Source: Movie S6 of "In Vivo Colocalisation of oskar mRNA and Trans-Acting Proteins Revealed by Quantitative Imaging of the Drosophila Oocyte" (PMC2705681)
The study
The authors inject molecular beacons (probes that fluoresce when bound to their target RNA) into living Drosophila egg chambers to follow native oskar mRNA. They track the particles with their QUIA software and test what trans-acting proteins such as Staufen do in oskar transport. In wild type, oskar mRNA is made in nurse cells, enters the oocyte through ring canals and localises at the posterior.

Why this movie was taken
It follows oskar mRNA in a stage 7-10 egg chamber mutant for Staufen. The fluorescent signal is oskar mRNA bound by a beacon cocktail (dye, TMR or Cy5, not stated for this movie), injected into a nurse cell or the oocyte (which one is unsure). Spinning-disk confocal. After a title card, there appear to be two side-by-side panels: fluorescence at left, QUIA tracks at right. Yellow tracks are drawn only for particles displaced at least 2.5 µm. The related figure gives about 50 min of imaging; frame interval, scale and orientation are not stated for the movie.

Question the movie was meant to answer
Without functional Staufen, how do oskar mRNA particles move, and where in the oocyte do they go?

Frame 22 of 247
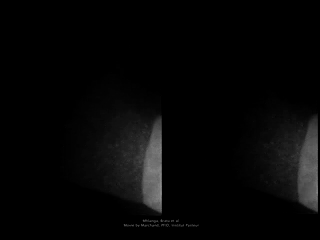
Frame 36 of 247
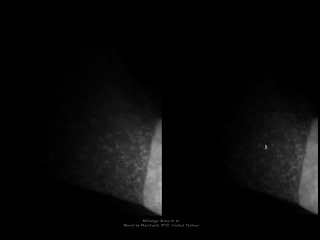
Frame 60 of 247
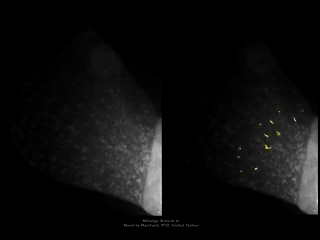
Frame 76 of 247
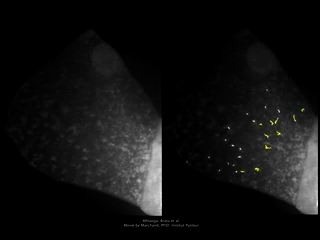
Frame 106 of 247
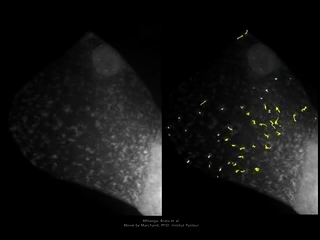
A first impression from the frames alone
The dense 'anterior' oskar pool sits only beside the injected cell, not along the whole presumed anterior margin. Seen: the densest fine particles hug the border with the bright cell throughout. The oblique margin between that cell and the nucleus, which should also be anterior, is much dimmer and has no comparable band. Known: in staufen mutants oskar is mostly retained near the anterior. Inference: nurse cells beyond the oblique margin probably carry no beacon, so the pool may mark where probe (or labelled RNA) enters rather than where oskar is retained. Local retention at the ring canal serving this cell is the alternative. This changes how the movie's main localisation result should be read, and the notes treat the pool as anterior without making this comparison.

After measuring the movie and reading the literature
Anterior oskar pool lies beside probe-filled nurse cell
In the one available movie of a fly egg chamber lacking working Staufen, the bright front pool of labelled oskar RNA lies beside the probe-filled nurse cell and not along the rest of the front edge in view, so its shape may reflect where label entered rather than where the RNA is held.

The deciding tests, injecting a different nurse cell or detecting total oskar in the same chamber, cannot be run on these files, so cause is inferred. What is seen comes from one egg chamber, the only staufen-mutant movie.

The brightness observation holds. At all 20 measured time points the oocyte rim facing the bright nurse cell outshines the oblique anterior rim, seven-fold at frame 60 and 3.3-3.5-fold at the end. The oblique side has no rim band: signal rises inward for some 25 pixels or more. Up to frame 130 this rim is dimmer than the centre and than the ventral rim at the same distance from the bright cell. The authors' outline of this chamber in Fig. 3A makes the oblique side anterior. 'Densest particles' is less secure: counts differ modestly in mid-movie, are unusable late, and fine particles also form an interior streak.

The simplest account is entry of label from one cell. The source-to-nucleus ratio falls steeply and the rim asymmetry narrows. Both wild-type movies that could be measured, S2 and S4, show the same kind of asymmetry beside their filled nurse cell, so it does not by itself show loss of Staufen. These rows were hand-chosen and not distance-matched. The oocyte-injected mutant in Fig. 3C has a broadly brighter anterior and no compact one-sided pool, but it is one image, judged by eye, with a bright nurse-cell side too.

Several measurements speak against entry alone. Granules beside the bright cell keep their contrast while the source loses nearly half its brightness. The ratio flattens near 3.5 instead of approaching one. Wild-type S4 has no granular pool there. Lingering near entry, possibly increased without Staufen, therefore remains open; differing optics and display prevent a fair comparison. Whether the dim rim holds unlabelled oskar cannot be seen. Fixed-tissue work independently finds oskar at the anterior margin of staufen mutants, so anterior accumulation itself is not in doubt here; only its shape and amount in this movie are.

The paper reports more anterior than posterior oskar in 23 of 23 chambers and invokes anterior flow. Fig. 3A shows the one-sided pool without comment in the passages I read. The nearest known case is injected bicoid RNA gathering at the cortex nearest its origin. What remains new is a measured caution about one movie.

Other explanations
A. Local retention at the entry canal or anterior cortex as main cause, with or without dependence on Staufen (0.2). For: lasting granules, absent in S4; flattening ratio; fixed staufen-null anterior oskar (PMC10202831). Against: asymmetry in wild-type S2 and S4; no band on the oblique rim. Test: other injection sites, not available.
B. Out-of-focus glow from the bright cell as main cause (0.05; certainly part of the diffuse signal). Against: discrete granules persist as the cell dims.
C. Oblique margin not anterior (0.05). Against: authors' outlines and A-P arrow in Fig. 3A, nucleus in that corner; similar wild-type facet with a nurse-cell outline beyond it in Fig. S4. The neighbouring cell itself is hardly visible in the movie.
D. Optics or contents: oblique rim curved out of focus or poor in RNA-bearing cytoplasm (0.05). The edge is sharp but z-sections are not available to exclude it.

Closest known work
Nearest in kind: PMC5125753 (opened, passages), summarising Cha et al. 2001 (not opened): injected naive bicoid RNA gathers at the cortex nearest its origin. Same: place of injection shapes the pattern. Differs: bicoid transcript, not a beacon on native oskar.
PMC10202831 (opened, passages): staufen null and RNAi oocytes keep considerable oskar at the anterior margin, seen without injected probe. Same mutant phenotype; no question of label entry.
PMC2585615 (opened, passages): oskar live imaging, states that staufen mutants accumulate oskar anteriorly; no margin comparison.
PMC2705681 (source, opened): same data, read as anterior localisation.
PMC8046350: opened but searched words gave no match.
Left as new: only the measured one-sidedness in this one chamber and the caution about reading it.

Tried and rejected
Automatic oblique-margin fits failed in late frames and were replaced by an overlay-checked fit. Particle counts are resolution-limited and give weaker or no support late. Duplicated frames and the annotation pause (about frames 145-173) rule out per-frame rates. Closing fade excluded. S7 and S8 could not test the margin. Mutant-to-wild-type granule comparison is not calibrated.

